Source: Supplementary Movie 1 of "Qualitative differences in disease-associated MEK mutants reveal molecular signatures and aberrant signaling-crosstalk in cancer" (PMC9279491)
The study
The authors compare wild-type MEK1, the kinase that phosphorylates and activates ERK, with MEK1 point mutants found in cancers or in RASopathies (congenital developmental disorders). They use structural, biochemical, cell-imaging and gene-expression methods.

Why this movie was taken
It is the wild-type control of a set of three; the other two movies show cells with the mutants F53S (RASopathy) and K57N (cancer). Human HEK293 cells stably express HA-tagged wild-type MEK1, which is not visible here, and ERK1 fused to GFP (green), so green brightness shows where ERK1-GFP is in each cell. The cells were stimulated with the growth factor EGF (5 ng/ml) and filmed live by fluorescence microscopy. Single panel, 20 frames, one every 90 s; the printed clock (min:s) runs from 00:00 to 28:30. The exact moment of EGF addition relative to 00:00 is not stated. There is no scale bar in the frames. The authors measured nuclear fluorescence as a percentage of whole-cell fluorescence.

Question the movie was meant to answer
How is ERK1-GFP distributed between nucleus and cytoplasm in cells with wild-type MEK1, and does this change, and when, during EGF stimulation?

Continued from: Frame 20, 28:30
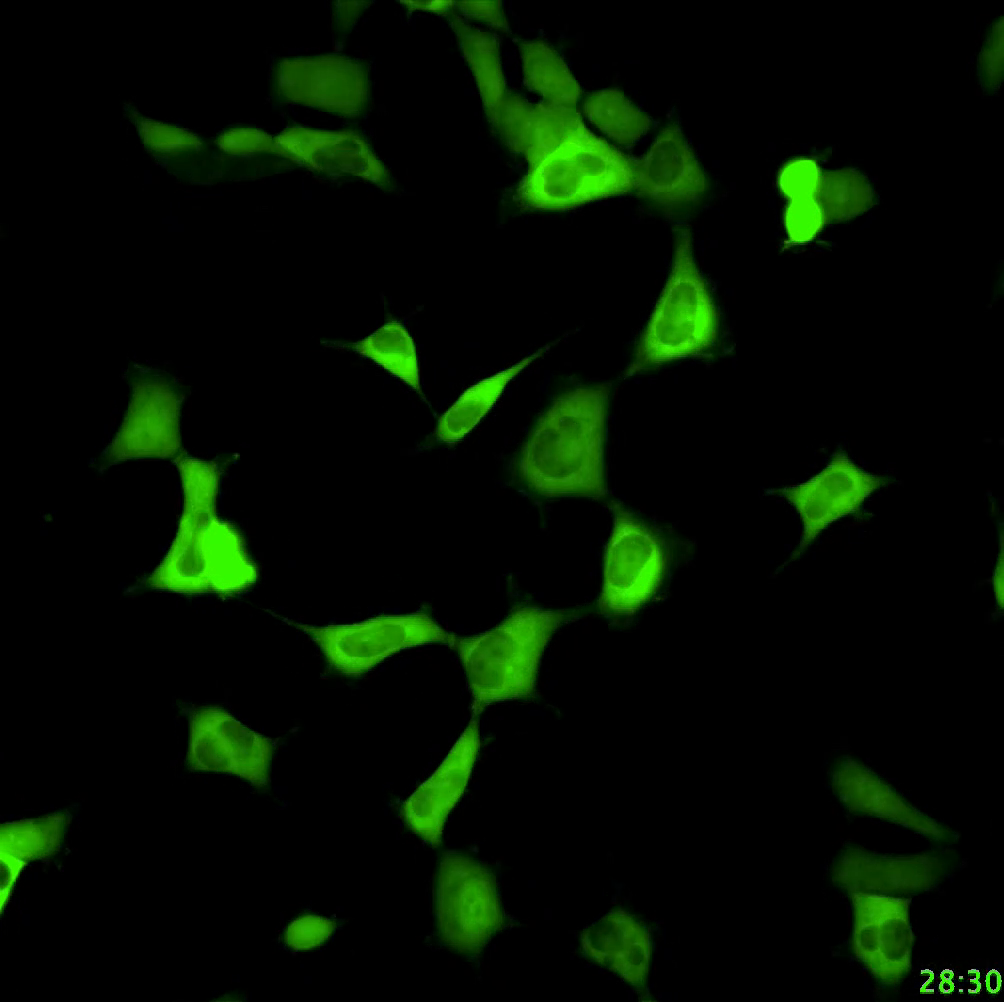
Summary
EGF signals through its receptor, Ras and RAF to MEK1, which phosphorylates ERK. From other work, phosphorylation releases ERK from cytoplasmic anchors, including MEK itself, so that it can enter the nucleus. Phosphatases and export then return it.

At 00:00, ERK1-GFP is mainly cytoplasmic in most cells with a visible nucleus. In 12 such cells, nuclear signal relative to the whole-cell mean (median) is flat at about 0.83 to 03:00, then 0.94 at 04:30, 1.13 at 06:00, 1.16 at 07:30 and 1.09 at 09:00. It is about 0.88 by 15:00 and stays there to 28:30, with no second wave. Entry is thus abrupt and exit takes about 7-9 min. Many nuclei only match their cytoplasm, but in several dim cells the nucleus briefly becomes the brighter compartment at 06:00-07:30. Probably feedback and receptor internalisation reduce MEK1 activation while existing phosphatases clear active ERK; none of these is visible here. Rapid, transient ERK activation by EGF, with early feedback, is known from HeLa cells (PMC3774369). Small ruffles appear by 03:00, retract by 09:00, and protrusions return from about 10:30-13:30 without ERK1 re-entry. Two saturated round cells elongate, furrow from 10:30 and form two lobes each by about 13:30, so they are dividing.

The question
With wild-type MEK1, ERK1 is mainly cytoplasmic, enters the nucleus in one transient pulse, then returns. The 00:00, 07:30 and 16:30 frames show exclusion, peak filling and renewed exclusion, and the 21:00 and 28:30 frames show that this persists. The paired-nuclei cell, the chain cells and the star-shaped cell show it best.

The movie answers the question clearly for direction and approximate timing, but only partly for amount. The ratios include light from cytoplasm above and below the nucleus and depend on cell thickness, focus varies, and the saturated cells cannot be scored. The delay after EGF is unknown because its addition is not timed. ERK1 location does not directly report phosphorylation. In the companion movies, by eye, nuclei of F53S cells also start dark but stay filled longer, many to 13:30 and outlined again around 16:30-19:30, while K57N nuclei are never clearly dark. The return by 15:00 is therefore a feature of the wild-type movie, not of the imaging.

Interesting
1. The paired nuclei of one cell fill and empty roughly together. Probably they read a shared cytoplasmic signal, whereas separate cells can differ: the double-nucleus cell at the lower right is still dark inside at 06:00 and fills at 07:30. I am moderately sure, because the two bodies could be lobes of one nucleus. A DNA stain with faster confocal imaging and an ERK activity sensor would test this.

2. Dim cells respond visibly, and their nuclei overtake the cytoplasm at the peak, whereas nuclei in many brighter cells only match it. Low expressers may have enough MEK1 to activate a larger share of their ERK1-GFP, or their flatter shape may show the nucleus better. Confidence is low. Phospho-ERK staining and confocal comparison across expression levels would distinguish these. The round dark compartment in the very bright cell at the lower left edge is not a counterexample: it is nearly empty throughout, so probably a vacuole, while a more nucleus-like oval beside it fills from 04:30.

3. Both saturated cells go from round to oval, then furrow with blebs at their ends within about 6 min, and the upper daughters start to respread by 28:30. Division is very likely for the upper cell and likely for the lower, whose daughters later overlap. A histone reporter at lower exposure would confirm it and show how ERK1 re-enters nuclei at mitotic exit.

